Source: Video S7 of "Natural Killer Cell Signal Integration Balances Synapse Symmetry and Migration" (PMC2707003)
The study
The authors study how natural killer (NK) cells combine signals from the integrin LFA-1, the activating receptor NKG2D and the inhibitory receptor NKG2A. They image NK cells meeting target cells, or placed on glass coated with antibodies or natural ligands for these receptors.

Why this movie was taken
It shows the human NK cell line NKL on slides coated with ICAM-1 alone, the ligand of LFA-1, without activating or inhibitory ligands. The cells were transfected with YFP-mem, a membrane-bound (palmitoylated) YFP. Live confocal images were taken at the slide surface every 10 s; the printed clock runs from 0 to about 20 min. Three panels, left to right: bright field; YFP-mem fluorescence (green, cell membrane; brightness differs between cells); interference reflection microscopy (IRM), which reports close contact of the cell with the glass. The IRM panel is blank white in the last frame. Each panel is 246 x 246 µm; scale bar 20 µm.

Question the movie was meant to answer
How do the shape, glass contact and position of NKL cells behave over time on ICAM-1 alone?

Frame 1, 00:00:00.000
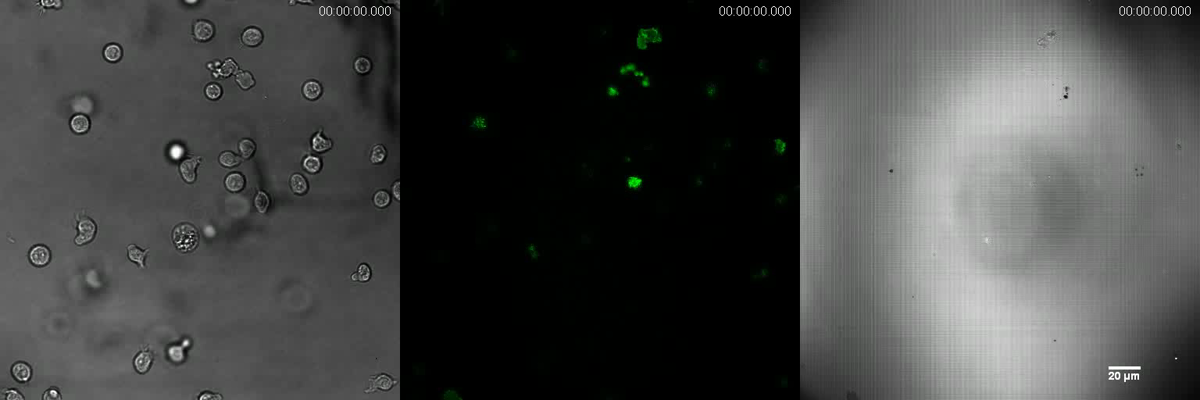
The system is a population of NKL cells, a human natural killer line, settling on glass that carries ICAM-1 and no ligand for NKG2D or NKG2A. The cells' integrin LFA-1 binds ICAM-1. From work on other lymphocytes, LFA-1 holds ligand weakly until signals from inside the cell or pulling by actin through talin shift it to a high-affinity form. Adhesion can then support either crawling, with a protruding front and a retracting rear, or a spread, symmetric, stationary contact like a synapse. The experiment asks which of these LFA-1 engagement alone produces.

At time zero most cells have landed but have barely engaged the surface. Many are still spheres about 12 µm across, and a few out-of-focus bodies are probably cells still above the glass. A minority are already elongated, angular or drawn to a point, so some cells have begun to polarize, or arrived that way. IRM shows no broad dark footprints, only scattered small dark spots that I cannot confidently assign to cells and could be debris. YFP-mem at the slide plane appears as small patches under a few cells, consistent with limited membrane near the glass, though expression also varies between cells. A single frame cannot show whether any cell is migrating.

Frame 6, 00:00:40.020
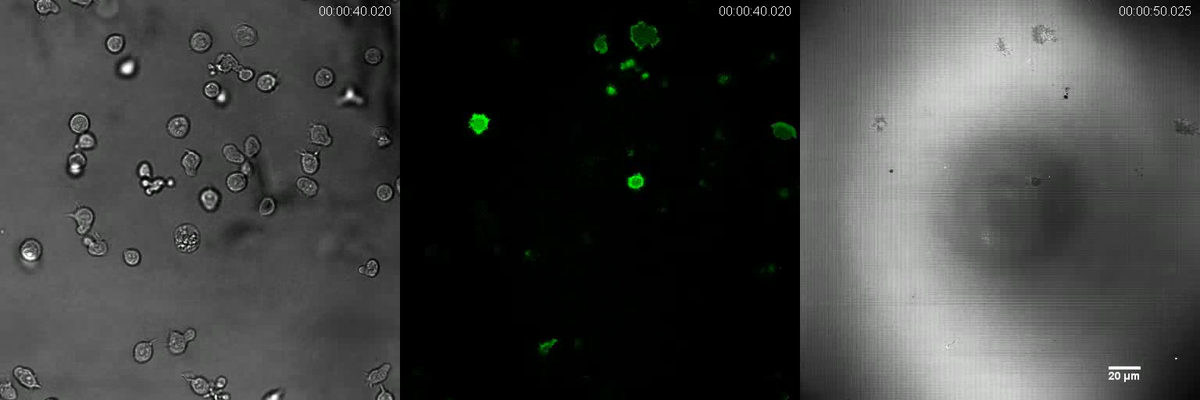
Individual NKL cells now attach and spread within tens of seconds, as expected if LFA-1 is binding ICAM-1 and actin is pushing membrane outward along it. The YFP-mem patch under one cell on the left grows from a dim spot to a bright, lobed footprint about 12 µm wide. The uppermost bright cell flattens to nearly 20 µm with a scalloped edge, and a central cell's patch becomes an edge-bright ring with short projections. Matching IRM footprints darken or appear beneath these cells, so close contact is growing, but they are mottled, suggesting uneven, patchy adhesion.

At time zero, the topmost IRM speckles were therefore probably early cell contact; the unchanged dark spot nearby still looks like debris.

Spreading is asynchronous, as more cells keep settling and many stay round. The cell near the right edge elongates and its footprint shifts several micrometres, possibly early crawling, though lopsided spreading could do this too.

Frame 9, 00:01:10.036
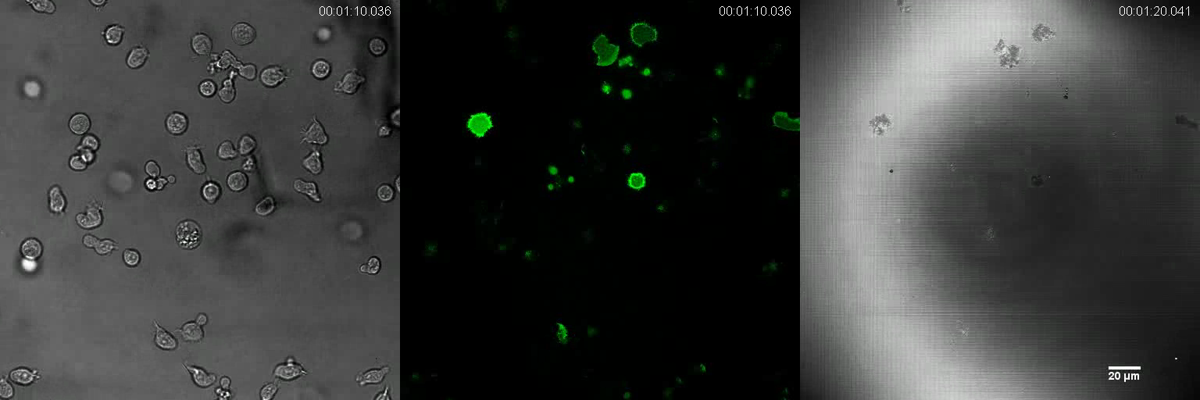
The NKL population is now dividing into two behaviours on ICAM-1: some cells crawl, while others spread in place. Near the bottom, one cell moves steadily by about 11 µm in 30 s, its body, YFP-mem patch and faint IRM footprint advancing together, and it ends teardrop-shaped. The cell at the right edge also keeps shifting in one direction, by about 6 µm, so crawling is now likelier than lopsided spreading. Probably actin pushes the front over fresh LFA-1–ICAM-1 bonds while myosin helps release the rear.

By contrast, the bright cell on the left stays put as its mottled footprint widens from about 9 to 13 µm, and the central edge-bright cell barely changes. The smaller upper cell expands into a lobed contact about 20 µm long, beside the already spread one.

Cells still arrive: one on the left lands and becomes elongated within about 20 s. Uneven background darkening in IRM prevents comparing contact tightness between cells.

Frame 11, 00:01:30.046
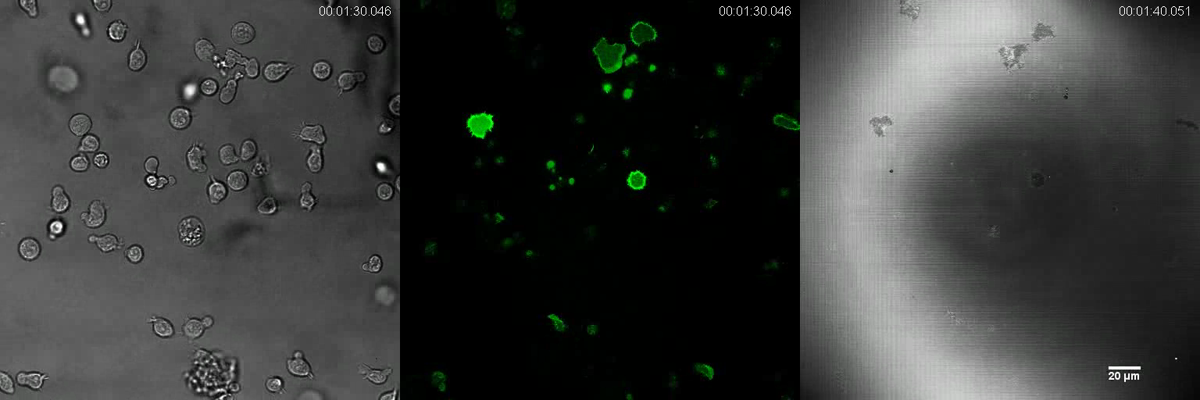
Crawling on ICAM-1 alone now looks sustained, and more NKL cells are joining it. The lower cell advances another 7–8 µm in 20 s, its body, YFP-mem patch and faint IRM footprint still moving together at roughly the earlier pace. Three other cells, two near the bottom and one at left, shift 4–6 µm while YFP-mem patches grow beneath their advancing sides. This suggests each protrudes a front that adheres, probably through actin-driven membrane extension over LFA-1–ICAM-1 bonds.

The bright left and central cells hold position, yet the left cell's IRM footprint rearranges into an arc while its YFP-mem outline barely changes. Close contact is therefore remodelled even in a stationary cell, perhaps through bond turnover. The smaller upper cell enlarges lopsidedly and its patchy contact shifts about 4 µm, so spreading may be turning into movement. The right-edge cell narrows without clear advance, so its apparent crawling is not continuous.

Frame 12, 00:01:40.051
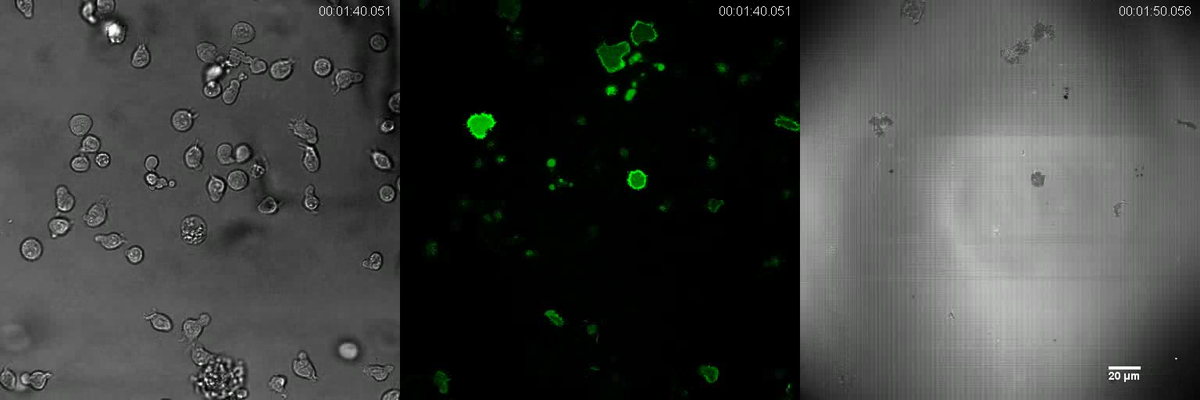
NKL cells continue to crawl on ICAM-1, and one cell that had barely engaged is now gaining close contact. The lower crawling cell advances another 3–4 µm in 10 s, so its pace is holding, while its YFP-mem patch broadens from a slanted band to a wider triangular footprint. That fits repeated actin-driven protrusion onto fresh LFA-1–ICAM-1 bonds rather than a single shape change. The smaller cell below the right-hand pair brightens in YFP-mem, and a crescent-shaped IRM footprint with a thin extension appears more clearly beneath it. Its lopsided contact suggests early polarization, although the IRM background brightened abruptly and exaggerates the gain.

That brightening also reveals the central cell's footprint as dark and compact, about 8–9 µm wide, but its size and YFP-mem outline have hardly changed, so it is stably adherent. The large spread upper cell becomes more angular and shifts about 3 µm, probably edge remodelling rather than established crawling.

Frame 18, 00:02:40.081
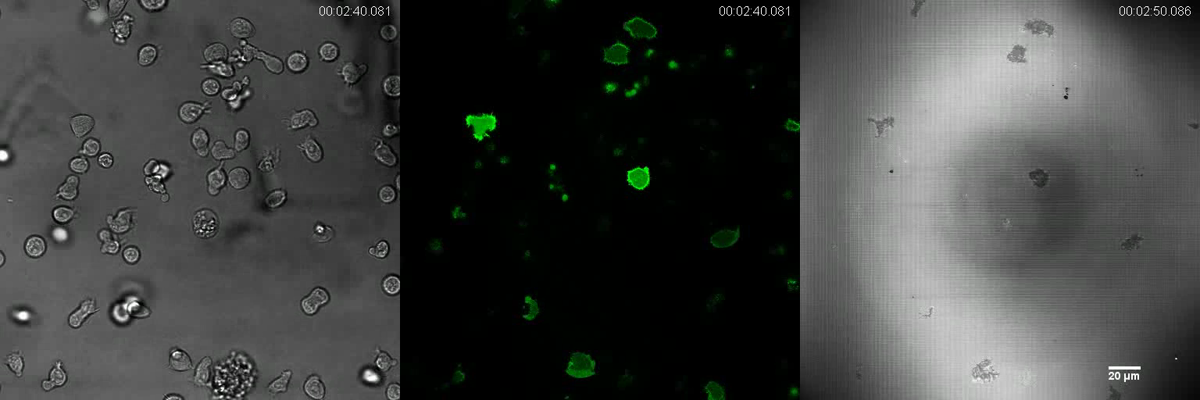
Several NKL cells have turned initial attachment on ICAM-1 into fast crawling, apparently without any NKG2D ligand. The cell below the right-hand pair, which had just gained a crescent-shaped contact, travels about 22 µm in 60 s. Its YFP-mem and IRM footprints move together and broaden, and it ends oval with a pointed end, so the crescent was early polarization. Near the bottom, another cell covers a similar distance while its small YFP-mem patch grows to about 17 µm across and a mottled IRM contact appears. Its neighbour, the earlier lower crawler, heads about 16 µm in a different direction and becomes crescent-shaped; that is slower than its previous 22 µm/min, so pace varies. These speeds are close to or somewhat above the 13–17 µm/min reported for T lymphoblasts on ICAM-1 (PMC2994845). The divergent paths argue against drift or flow and fit actin-driven fronts forming new LFA-1 bonds while rears release.

The bright left cell stays put but its margin retracts between lobes, probably where adhesions persist. The large upper cell's contact shrinks to about 16 µm, so its spreading was reversible. The central cell remains anchored; the darkening around it is uneven IRM background.

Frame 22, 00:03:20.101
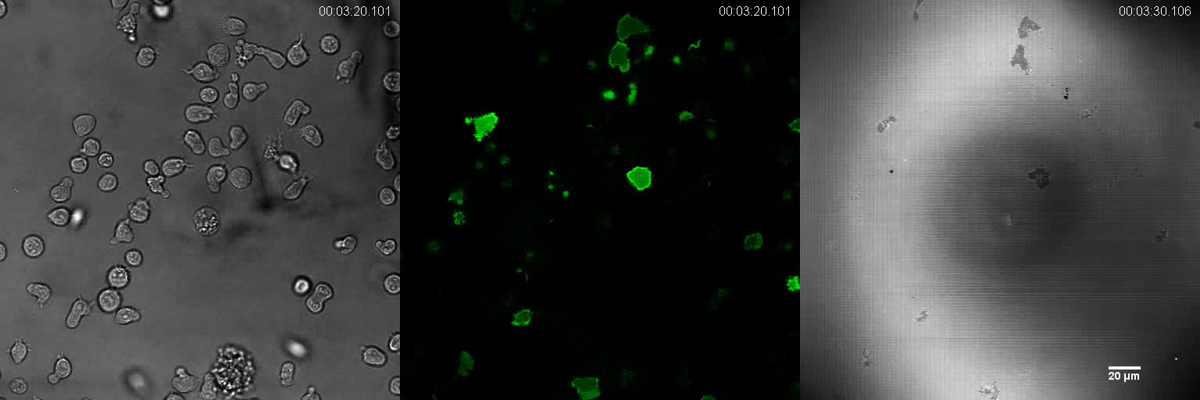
Crawling NKL cells now keep going but reshape and change pace, while others stay anchored on the same ICAM-1. The fast cell below the right-hand pair travels another 18 µm in 40 s, curving slightly, as its YFP-mem patch contracts from a long oval to about 11 µm and its IRM footprint moves with it. Its rear must therefore detach as fast as its front attaches, probably through myosin-driven release of LFA-1 bonds. The largest lower cell also advances about 14 µm, but its crescent-shaped neighbour moves 8 µm, then nearly stops and becomes compact, so crawling is intermittent.

Both upper cells lose their rounded outlines: one becomes triangular and shifts 5–7 µm, the other lengthens with a tapered contact, suggesting that stationary spreading can give way to polarization. The bright left cell draws in its lower lobe, and the central cell remodels its edge without leaving. Fresh footprints appear beneath two more cells, so recruitment to close contact continues.

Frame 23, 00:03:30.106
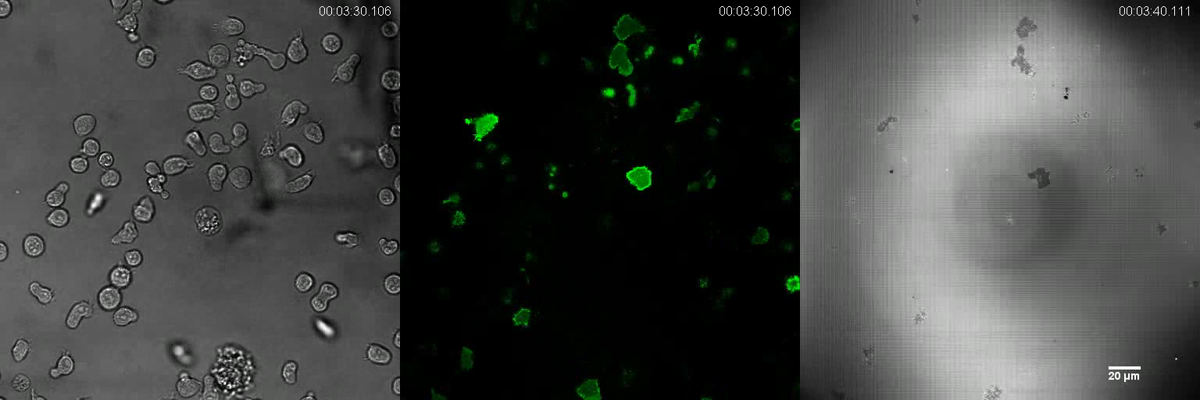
NKL cells are still recruiting and remodelling contact on ICAM-1 within 10 s, with crawlers and anchored cells side by side. An elongated cell in the upper right extends its YFP-mem patch from about 9 to 15 µm, consistent with an actin-driven front building new LFA-1 bonds. The fast right-hand cell advances about 5–6 µm, holding its pace.

A left-hand cell shifts 3–4 µm in roughly the opposite direction. Flow does exist above the glass: suspended out-of-focus bodies are carried about 20 µm in the same 10 s, broadly the way the fast cell moves. It may add to that cell's advance, but it cannot explain the opposing movement.

The central cell stays anchored while its IRM footprint, now about 13 µm across, rearranges its lobes, suggesting local contact turnover without net travel; the brighter background prevents judging tightness. The left bright and upper cells change only at their edges.

A correction: the IRM clock runs 10 s ahead of the other panels, so earlier same-moment comparisons were slightly offset.

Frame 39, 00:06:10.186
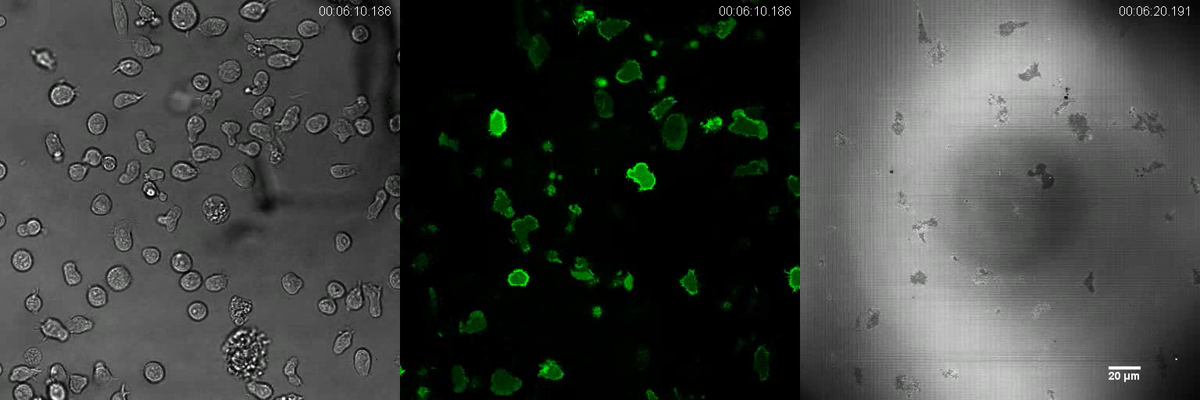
NKL cells now hold much more close contact with ICAM-1. Dark IRM footprints and total YFP-mem contact area both roughly double, while separate YFP-mem patches increase by less than half, so settled cells enlarge their contacts as others join, as expected if LFA-1 adhesion matures without NKG2D ligand. One newly adherent cell, right of centre, gains a dark footprint by about 4:00, enlarges almost in place, then narrows to a dagger shape with only about 7 µm of displacement. A bright lower cell, already present as a round body, makes firm contact near 4:50, and its footprint fills into a compact patch about 10 µm wide; the cell beside it creeps about 20 µm as its contact broadens and branches.

The fast right-hand cell spreads to about 20 µm near 5:10, meets an adherent neighbour, loses almost all contact by 6:00 and turns back.

The central cell stays anchored while growing lobes. The left bright cell retracts its projections into a compact oval, its contact shifting about 9 µm, so it creeps. The two upper cells stay within about 10 µm, so their tapering did not start sustained crawling. A granular, probably dying cell and the large clump drift about 9 and 15 µm with the flow, so slow movement may include passive displacement.

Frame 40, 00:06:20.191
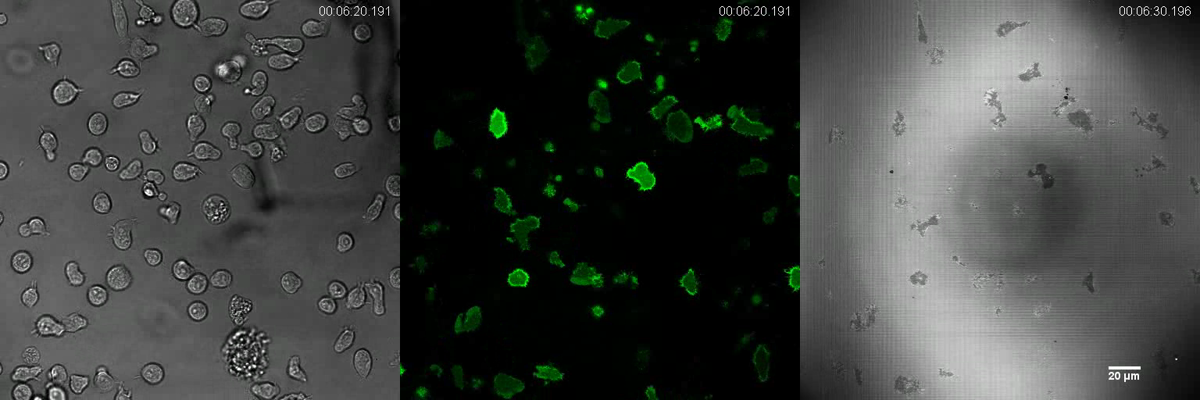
Crawling NKL cells now show a front and a rear within the contact itself. The large dim oval cell above and right of centre advances about 4–5 µm in 10 s, with a smooth leading margin and fine YFP-mem threads along its trailing side. Those threads are probably retraction fibres, membrane held by LFA-1–ICAM-1 bonds that have not yet released.

Fronts are gained and lost just as quickly. Below and left of centre, two cells lie touching, and the YFP-mem contact beneath them, a smooth crescent and a separate patch, spreads until the two almost join across about 20 µm, probably as an actin-driven lamella settles onto ICAM-1. Their neighbour does the reverse, its smooth patch about 10 µm long collapsing to a small ragged remnant, so protrusion does not guarantee lasting adhesion. The spiky cell near the right-hand pair pushes a lobe out about 3–4 µm.

The central and bright left cells stay put with only slight edge changes, while a few small new YFP-mem patches suggest that cells are still making contact.

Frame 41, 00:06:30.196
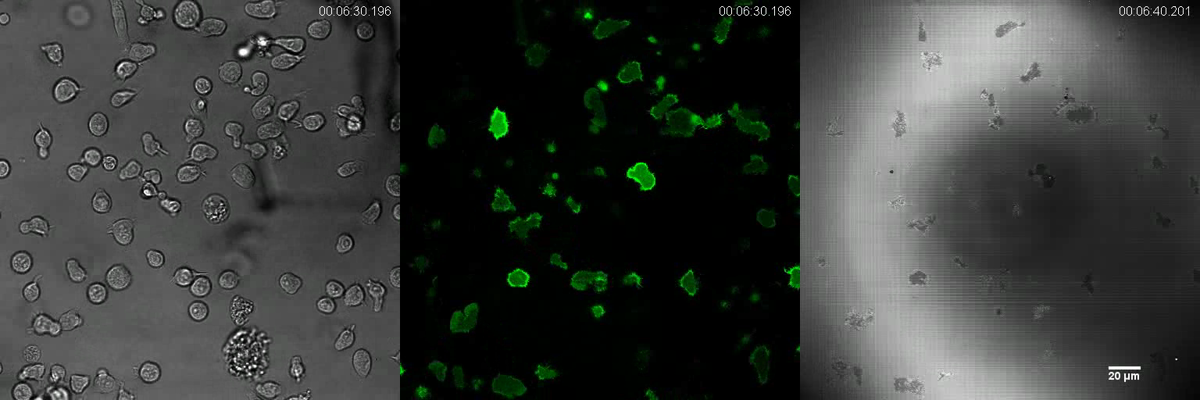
NKL cells keep enlarging and losing contact on ICAM-1 within seconds, while the central cell stays anchored. The large dim oval cell advances another 3–4 µm as its IRM footprint becomes broader and more continuous, so its front still appears to be building LFA-1 adhesion. Near the right edge, the formerly fast crawler, which had lost almost all contact about half a minute earlier and turned back, rebuilds it: its YFP-mem patch grows from roughly 7 to 11 µm over a darkening IRM footprint. A cell can therefore shed nearly all close contact and re-adhere. The ragged, recently shrunken patch below centre fills in again without the cell moving away, so protrusions retract and re-form over adhesions that probably persist.

The central cell's three-lobed footprint and the right-hand triangular contact barely shift, so firm attachment continues; the spreading IRM background shadow hides any change in tightness. Two granular cells show only pale mottling, with no clear dark footprint, consistent with poor adhesion. The contacts of the two touching cells below and left of centre show a gap again, so each cell keeps its own adhesion.

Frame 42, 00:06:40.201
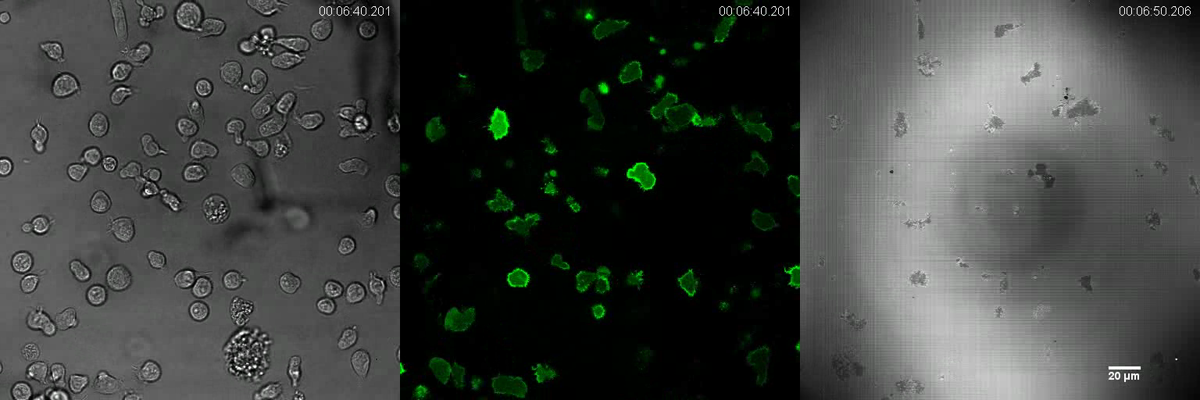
NKL cells keep remodelling individual contacts on ICAM-1 without leaving their sites, while the large dim oval cell still creeps forward. The triangular contact at lower right changes from a narrow, branched IRM footprint about 14 µm long to a filled one about 10 µm long. Its YFP-mem outline barely moves, so the underside probably settles between existing LFA-1 adhesions as its tip withdraws. The small round cell below centre widens its dark spot from about 4 to 6–7 µm in place, consistent with early spreading, although the abruptly brighter IRM background also makes it easier to see.

The central cell keeps its three-lobed footprint, and the granular cells remain pale even in better contrast, which strengthens the reading of poor adhesion. The two touching cells below and left of centre now show clearly separate YFP-mem patches. The dim oval cell shifts about another 3 µm, so its crawling continues slowly. Other footprints that appear were mostly revealed by the background change, so I would not count them as new adhesion.

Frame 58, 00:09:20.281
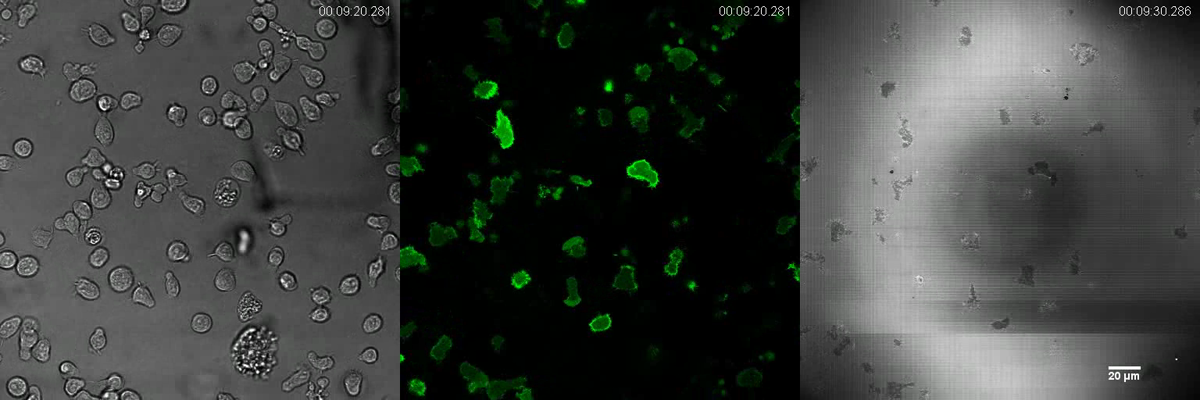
Firm adhesion on ICAM-1 proves reversible here without the cell leaving, while other contacts keep maturing. The lower-right cell whose triangular footprint had seemed secure narrows it, and by about 8:00 the dark contact has gone; its body stays over a YFP-mem spot only about 5 µm wide. Its LFA-1 bonds probably released together apart from that remnant. The mottled patch beside it belongs to a different cell: the one with the ragged contact below centre re-spreads into a smooth front and crawls about 30 µm to this site, touching the failing contact on its way.

The small round cell below centre roughly doubles its footprint, to about 11 µm, and makes it two-lobed while shifting only about 6–7 µm, so its spreading is now clear. The right-hand member of the touching pair beside it forms a dark, triangular contact and advances about 13 µm in two minutes. The granular cell near the centre drifts about 8 µm and in a more transverse direction, so passive drift is unlikely to explain this advance.

The central cell keeps its three-lobed contact although its YFP-mem outline smooths, and the bright left cell elongates almost in place. The large dim oval cell's footprint has left its former site.

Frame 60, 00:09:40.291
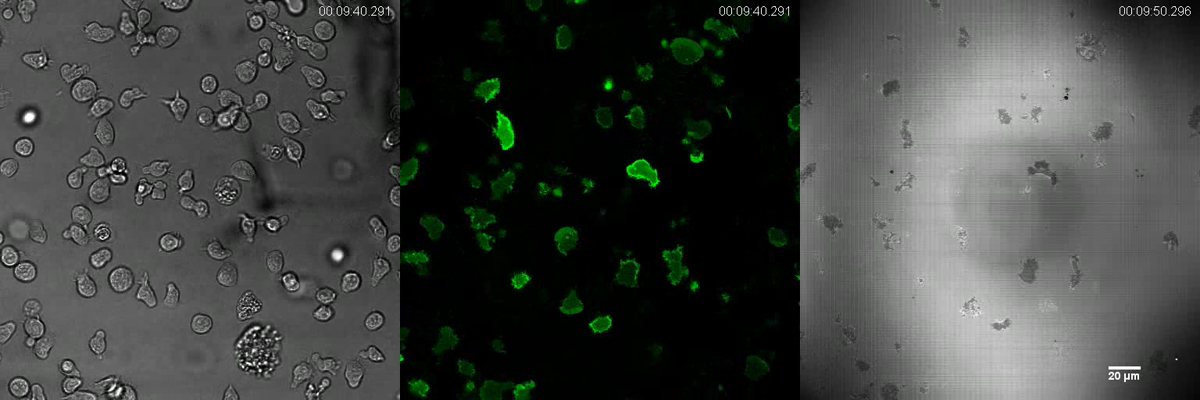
NKL cells on ICAM-1 are still crawling with a clear front and rear, even this late and with no NKG2D ligand. A cell below centre starts with a broad leading contact and a narrow trailing one. It advances about 6 µm in 20 s as the tail draws into the body, leaving a compact, fringed footprint. Probably actin extends the front while myosin helps release the rear's LFA-1 bonds. The cell just above it moves a similar distance away from it, and the large dim cell at upper right glides about 5 µm in another direction, so flow cannot explain all three.

These three crawlers have pale, mottled IRM footprints, while the barely moving central and two-lobed cells keep darker ones. Yet another cell, toward the right edge, glides at least 6 µm in the same 20 s on a compact dark footprint, so dark contact does not by itself mean a stationary cell.

Other cells are building adhesion. At upper right, a narrow contact broadens into a dark footprint about 15 µm long, and just below it a small YFP-mem patch appears over faint new contact. The triangular contact right of centre also enlarges with only about 3 µm of displacement.

